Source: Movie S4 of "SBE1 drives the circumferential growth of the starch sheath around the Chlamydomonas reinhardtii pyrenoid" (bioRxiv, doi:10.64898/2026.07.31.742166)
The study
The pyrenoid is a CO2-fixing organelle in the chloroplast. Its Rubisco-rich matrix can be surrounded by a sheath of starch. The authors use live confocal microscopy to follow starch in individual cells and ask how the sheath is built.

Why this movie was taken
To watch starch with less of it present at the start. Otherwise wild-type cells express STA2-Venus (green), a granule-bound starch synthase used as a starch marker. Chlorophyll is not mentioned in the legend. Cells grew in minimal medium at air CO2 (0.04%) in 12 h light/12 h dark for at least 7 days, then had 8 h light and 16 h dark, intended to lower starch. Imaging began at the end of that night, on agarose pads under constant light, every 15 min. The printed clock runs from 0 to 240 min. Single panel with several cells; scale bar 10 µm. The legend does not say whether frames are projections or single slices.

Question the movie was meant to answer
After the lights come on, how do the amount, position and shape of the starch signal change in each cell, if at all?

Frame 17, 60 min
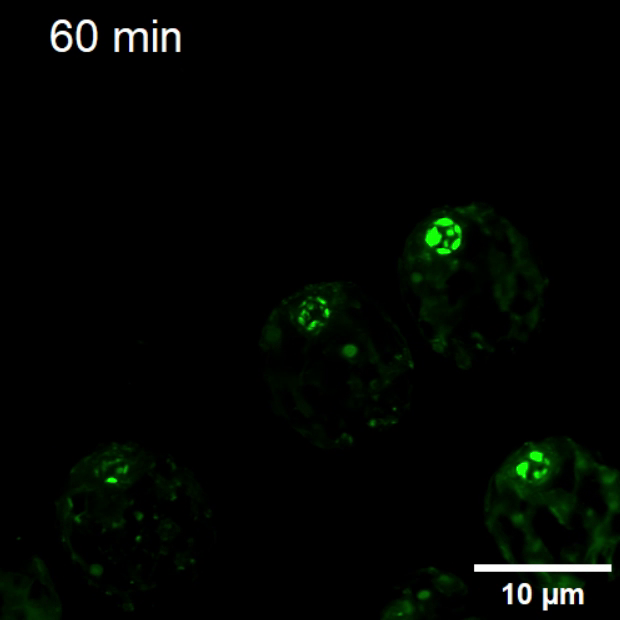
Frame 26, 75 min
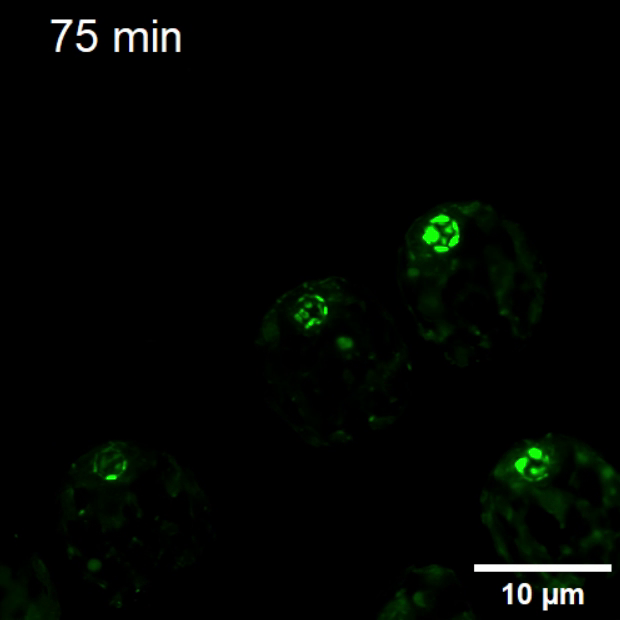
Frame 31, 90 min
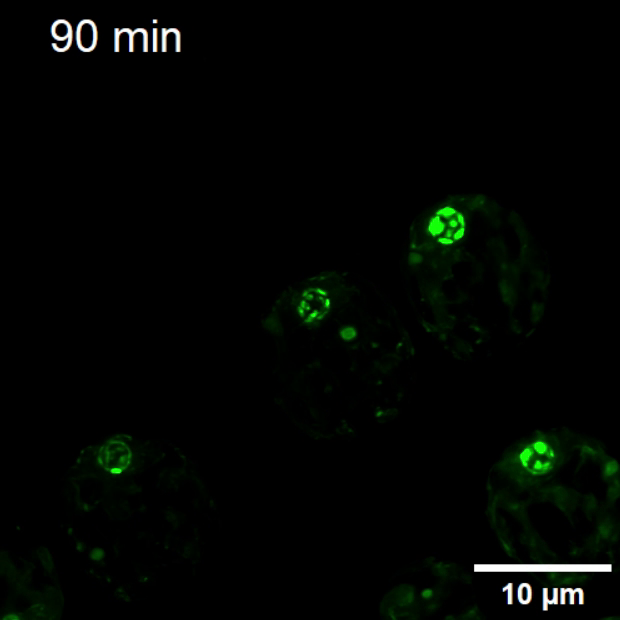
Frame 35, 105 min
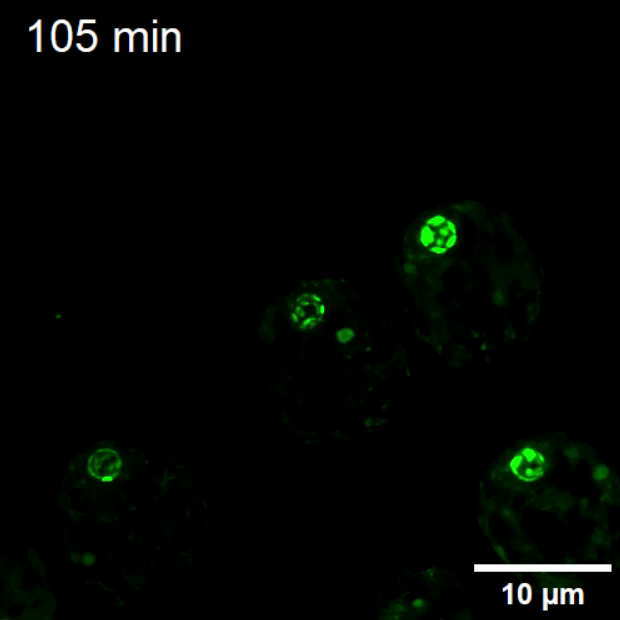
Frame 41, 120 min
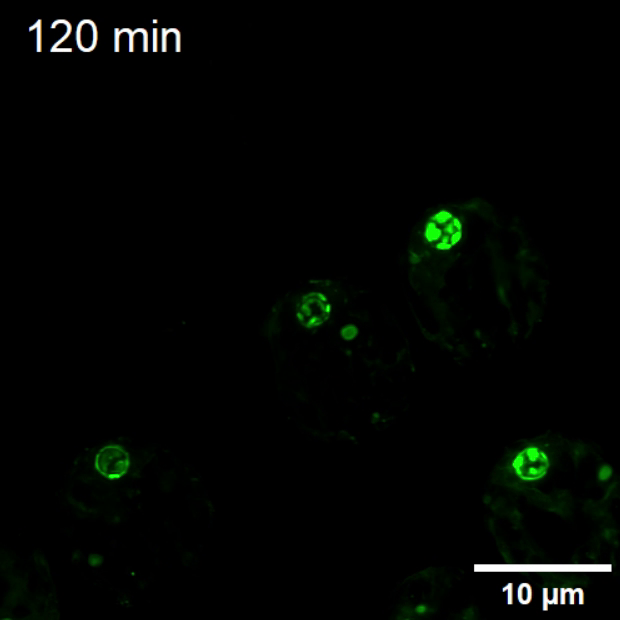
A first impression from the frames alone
A thin, nearly complete ring forms between 60 and 90 min with few visible starting granules. Seen: the lower-left cell begins with scattered specks and one bright granule. Streaks at 60 min and fine arcs at 75 min become a thin, almost even ring by 90 min, with the granule still on its edge. The lower-right cell instead builds arcs between thick granules that stay distinct for hours. Inference: starch may spread as thin plates over the whole matrix surface, with leftover granules adding only local thickness. Alternatively, STA2-Venus may coat the matrix surface before much starch exists. That would suggest a surface that recruits the enzyme or nucleates starch. The plane may also have moved toward the pyrenoid's middle at 60-75 min.

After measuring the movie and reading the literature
One nearly bare pyrenoid gains a starch-marker ring
After a long night, one of four followed algal cells, which had only one bright starch granule near its CO2-fixing organelle, showed weak spots and streaks of a starch marker there by 30-60 minutes of light, and these became a thin, fairly even ring by 75-90 minutes.

Three tests that the mechanism needs cannot be run on these files: electron microscopy or an independent starch stain at 45-90 min, a matrix marker, and STA2-Venus in a starchless strain. What follows separates the seen from the inferred.

Seen. Chlamydomonas surrounds its pyrenoid, the Rubisco condensate that fixes CO2, with starch. One of four cells followed after an extended night began with scattered specks and one bright granule. Outside that granule, the marker along the ring path equals control rings at 0 min (9 versus 8), then reaches 33 at 60 min, 52 at 75 and 64 at 90, while controls fall to 2. Coverage is 0.79 at 60 and 1.00 at 75 min; unevenness falls from 0.65 to 0.26 between 60 and 90 min. Before 75 min the centre is inferred, and a free fit gives different early coverage (0.85 at 30, 0.67 at 60), though both agree on closure at 75. Weak foci and streaks precede the ring. Gaps close at 60-105 min in 3 of 4 cells; the fourth is saturated throughout. Only the lower-left cell among the unsaturated ones becomes this even; the middle cell stays uneven. The lower-right cell's thick granules saturate the display.

A focus shift is unlikely: the movie matches the maximum-projection row of Fig. 3 and stacks covered whole cells.

Inferred, about 70%: several small foci on the matrix surface spread sideways and merge. Smooth closure fails in most sbe1 pyrenoids measured (9 hand-picked). Against it, one S1 cell forms no obvious ring and S3 daughters rebuild granular clusters. One S7 cell does repeat the patch-to-ring sequence, under another treatment.

Could STA2 paint the matrix? A published saga1;saga2 mutant has matrix and stromal starch without an STA2-Venus ring. Stromal loss far exceeds pyrenoid gain between 30 and 90 min (91k versus 29k), so simple transfer is not shown. Recruitment by a SAGA- or primer-bearing surface stays open; the paper's sta6 test concerns SBE1.

The source paper already says that sparse cells appear to form granules de novo on the matrix, growing circumferentially to near coverage by about 120 min, with the caveat that they may have been undetectably small or moved. Clustered initials that coalesce and grow anisotropically after a 16 h night are known in Arabidopsis. What remains new is one unplotted extreme cell: a useful example of a reported process, of low to moderate interest.

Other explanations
1. STA2-Venus binds bare matrix unaided, before much starch exists: about 7%. For: stromal signal falls while the ring rises. Against: the stromal loss from 30 to 90 min (91k) far exceeds the pyrenoid gain (29k) and the total drops from 190k to 128k, so simple transfer is not shown; ring site equals control at 0 min; saga1;saga2 has matrix and stromal starch but no STA2-Venus ring; most sbe1 rings measured are gapped. The direct test, STA2 in sta6, is not shown (Fig. 5C is SBE1).
2. Recruitment to a SAGA- or glucan-primed surface before a complete sheath: about 10%, untested. saga1;saga2 does not exclude it, because it removes that surface.
3. Granules already present but too small to see, or moved in from stroma: about 15-20%, raised by the authors. 2-4 weak foci at 0-15 min fit. This overlaps the best explanation, differing only in where the foci came from.
4. Focal-plane shift: about 3%. The movie matches the Max-Z row of Fig. 3 and stacks covered whole cells at 0.3 um.
5. Display scaling or clearing of haze: unlikely; ring signal rises sevenfold by 90 min while controls fall.

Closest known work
Nearest: the source, 10.64898/2026.07.31.742166 (PMC13484568; opened by DOI). Same movie; reports apparent de novo granules and circumferential closure. Left as new: one unplotted cell starting from about one bright granule, closing by 75-90 min.
PMC13167743 (opened, parts): SAGA1/SAGA2 needed for matrix-associated starch; proposed surface initiation then growth around the matrix; no STA2-Venus ring in the double mutant. Differs: fixed 3 h and 21 h points after a CO2 shift.
PMC8626487 (opened, parts): Arabidopsis after a 16 h night forms multiple initials within 15 min of light, which coalesce and grow anisotropically. Differs: no pyrenoid; EM and isotope evidence.
PMC10823261 (search opening only): SAGA1/2 promote starch around proto-pyrenoids in Arabidopsis.

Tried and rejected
Focus shift (projection). Splice or clock fault: image changes coincide with the 15-min steps. A different mode or speed in the lower-left versus lower-right cell: not supported, since gaps close at similar times; saturation hides lower-right thickness. A check control counts: invalid (image altered in place), not used. Upper-right evenness: saturated from 0 min. Reading total fluorescence as starch mass or as a conserved pool: rejected; the total rises 123k to 190k by 30 min and falls to 128k by 90. The 0-15 min jump in stromal signal in three measured cells is unexplained; compression or focus is possible.

